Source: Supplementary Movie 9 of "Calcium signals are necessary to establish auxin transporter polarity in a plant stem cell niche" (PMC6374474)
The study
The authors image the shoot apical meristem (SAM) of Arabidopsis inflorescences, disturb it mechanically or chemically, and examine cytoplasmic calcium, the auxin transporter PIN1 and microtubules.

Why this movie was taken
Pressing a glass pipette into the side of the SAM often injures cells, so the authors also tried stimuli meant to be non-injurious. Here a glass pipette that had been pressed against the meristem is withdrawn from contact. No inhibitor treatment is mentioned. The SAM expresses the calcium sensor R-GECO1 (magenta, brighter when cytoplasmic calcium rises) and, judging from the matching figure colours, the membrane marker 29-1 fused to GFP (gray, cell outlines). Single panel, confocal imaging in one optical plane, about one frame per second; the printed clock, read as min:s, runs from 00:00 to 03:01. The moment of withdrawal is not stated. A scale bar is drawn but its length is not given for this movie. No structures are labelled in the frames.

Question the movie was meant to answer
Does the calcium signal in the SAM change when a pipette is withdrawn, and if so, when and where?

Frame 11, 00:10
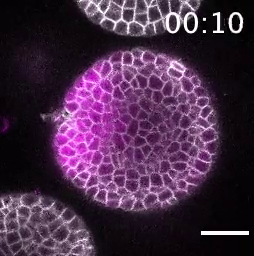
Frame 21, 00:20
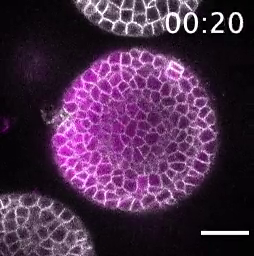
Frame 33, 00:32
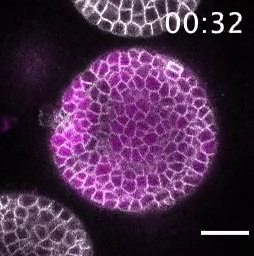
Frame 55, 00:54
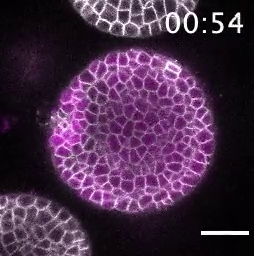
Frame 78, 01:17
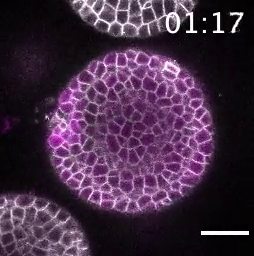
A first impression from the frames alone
Stronger calcium pulses end sooner and weaker distant pulses last longer. Trough cells rise strongly by about 00:10 and are low by 00:28. Centre cells reach a smaller peak near 00:32 and are near baseline only by about 01:17. The opposite flank peaks lowest, at 00:40 to 00:50, and returns only by about 01:40. Outside the lasting patch, duration therefore grows as amplitude falls. A diffusing messenger spreads out in time with distance, which could explain the long distant pulses. Plant calcium pumps activated by calmodulin are also known, so a large rise may speed its own removal. The two explanations are not separated here.

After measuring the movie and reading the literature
Distant calcium pulses broaden beyond the dark crescent
After a pipette is pulled off a plant shoot tip, the calcium pulse becomes weaker and somewhat longer as it crosses the tissue, partly because it rises more slowly; in this movie the abrupt difference is a narrow band of cells near the contact, the dark crescent the authors already reported, whose pulse is unusually short.

Two tests came out against parts of the original reading and of my first draft. A fast-decaying band was not repeated outside this movie, and strength and distance cannot be separated within it.

Pulling a pipette off an Arabidopsis shoot apex sends a calcium wave across it. I measured 164 cell regions. Outside the lasting patch, amplitude falls with distance and pulse width grows from 23 s in the trough band to about 52 s on the opposite flank. In the band, 16 of 18 cells are narrower than the distant median, and 25 of 29 flank cells are wider than cells just past the band. Baseline, gamma and scatter changes leave this intact.

The statement that strong pulses end sooner is only partly right. The largest rises, in the lasting patch, end late. Trough cells still hold about 43% of their peak at 00:28. Beyond 55 px, decay shows little dependence on distance (rho 0.09) or on amplitude at fixed distance (-0.02), and broadening is more in the rise. Against that flatness, two of five analysis settings give weak positive slopes (0.20 and 0.23), and the flank's late fall is nearly as quick as the trough's.

Width profiles repeat in both other usable movies. After prodding, 16 of 21 band patches are narrower than the distant median; after laser ablation, 67 of 67, or 59 of 61 where saturation is low. Decay does not repeat: strongly fast decay occurs in 13 of 18 band cells here, 0 of 21 and 1 of 67 patches there, and beyond the band decay lengthens with distance in both (rho 0.62 and about 0.4). So a general local shut-off or uniform clearance is not claimed.

The cause is untested. A spreading trigger is favoured: the front goes roughly as the square root of time (0.39-0.54 over settings). But peak time and width grow as powers 0.98 and 0.45 of distance, not the square expected if calcium copied a passive diffusing pulse. Strength-dependent pumping remains open, because in the prodding movie width follows amplitude at fixed distance.

The paper reports the dark crescent, the last-recovering near cells and the slowing front, and plots tissue-level intensity, area and speed. It does not plot width by position in anything I read. Bellandi and colleagues already tie similar slowing plant waves to diffusing amino acids. What is left as new is the modest distal broadening in the shoot apex, one example per stimulus.

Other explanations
1. Large rise activates calmodulin-dependent pumps. FOR: Movie 7 width follows amplitude at fixed distance (partial -0.47 to -0.49, a check, some clipping); within Movie 9's 36-60 px band partial -0.41, n=27; ACA8 affects recovery elsewhere. AGAINST: the lasting patch has the largest rise and slow decay; beyond 55 px in Movie 9 decay-amplitude partial is -0.02. Not excluded, about 20%.
2. Pure passive diffusion copied by calcium. FOR the front exponent; AGAINST the width and peak-time powers. 10%.
3. Desensitised entry or lost driving force in the near band. Untested; could explain Movie 9's fast trough. Not shown in the two other movies, where band decay is ordinary. 10%.
4. Measurement. Clipping lengthens strong pulses, opposite to the trend; scatter, baseline and gamma changes keep the width trend. But flank signals are weakest, the baseline rests on one frame, and gamma or baseline choice alters whether decay is flat. 10% that most distal broadening is of this kind.

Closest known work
Nearest: PMC9586480 (Bellandi 2022, passages opened): Arabidopsis wound and touch calcium waves slow with distance; glutamate front goes as t^0.494, read as diffusion. Same: front near t^0.5. Left as new: per-cell pulse width against distance in the shoot apex, one movie of withdrawal plus one each of prodding and ablation.
PMC6374474 (source, opened): same waves, crescent, last-recovering near cells, slowing front; no width by position.
PMC12187931 (passages): calcium highest and longest near wounds in roots; fits the lasting patch only.
PMC3963930 (passages): keratinocyte waves with a ring and diffusing ATP model; animal, mechanism differs.
PMC5853299 (passages): aca8 recovers ~30% more slowly after eATP; no spatial data.
PMC8904797 (passages): concentric trichome waves, 1.0 um/s; no width gradient in passages read.

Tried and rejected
Rejected by the final check: a repeated, twofold faster shut-off in the band (13 of 18 in Movie 9, 0 of 21 and 1 of 67 in Movies 7 and 8), and near-uniform clearance in all three movies. Also not supported: a single decay-amplitude law in Movie 9; frame interpolation, scatter, baseline or gamma as the source of the width trend; inner versus margin position (40 v 46, 41 v 42, 43 v 48 s; margin slightly wider each time, so a small position effect is not excluded). NMF components are not used, since any travelling pulse splits that way.

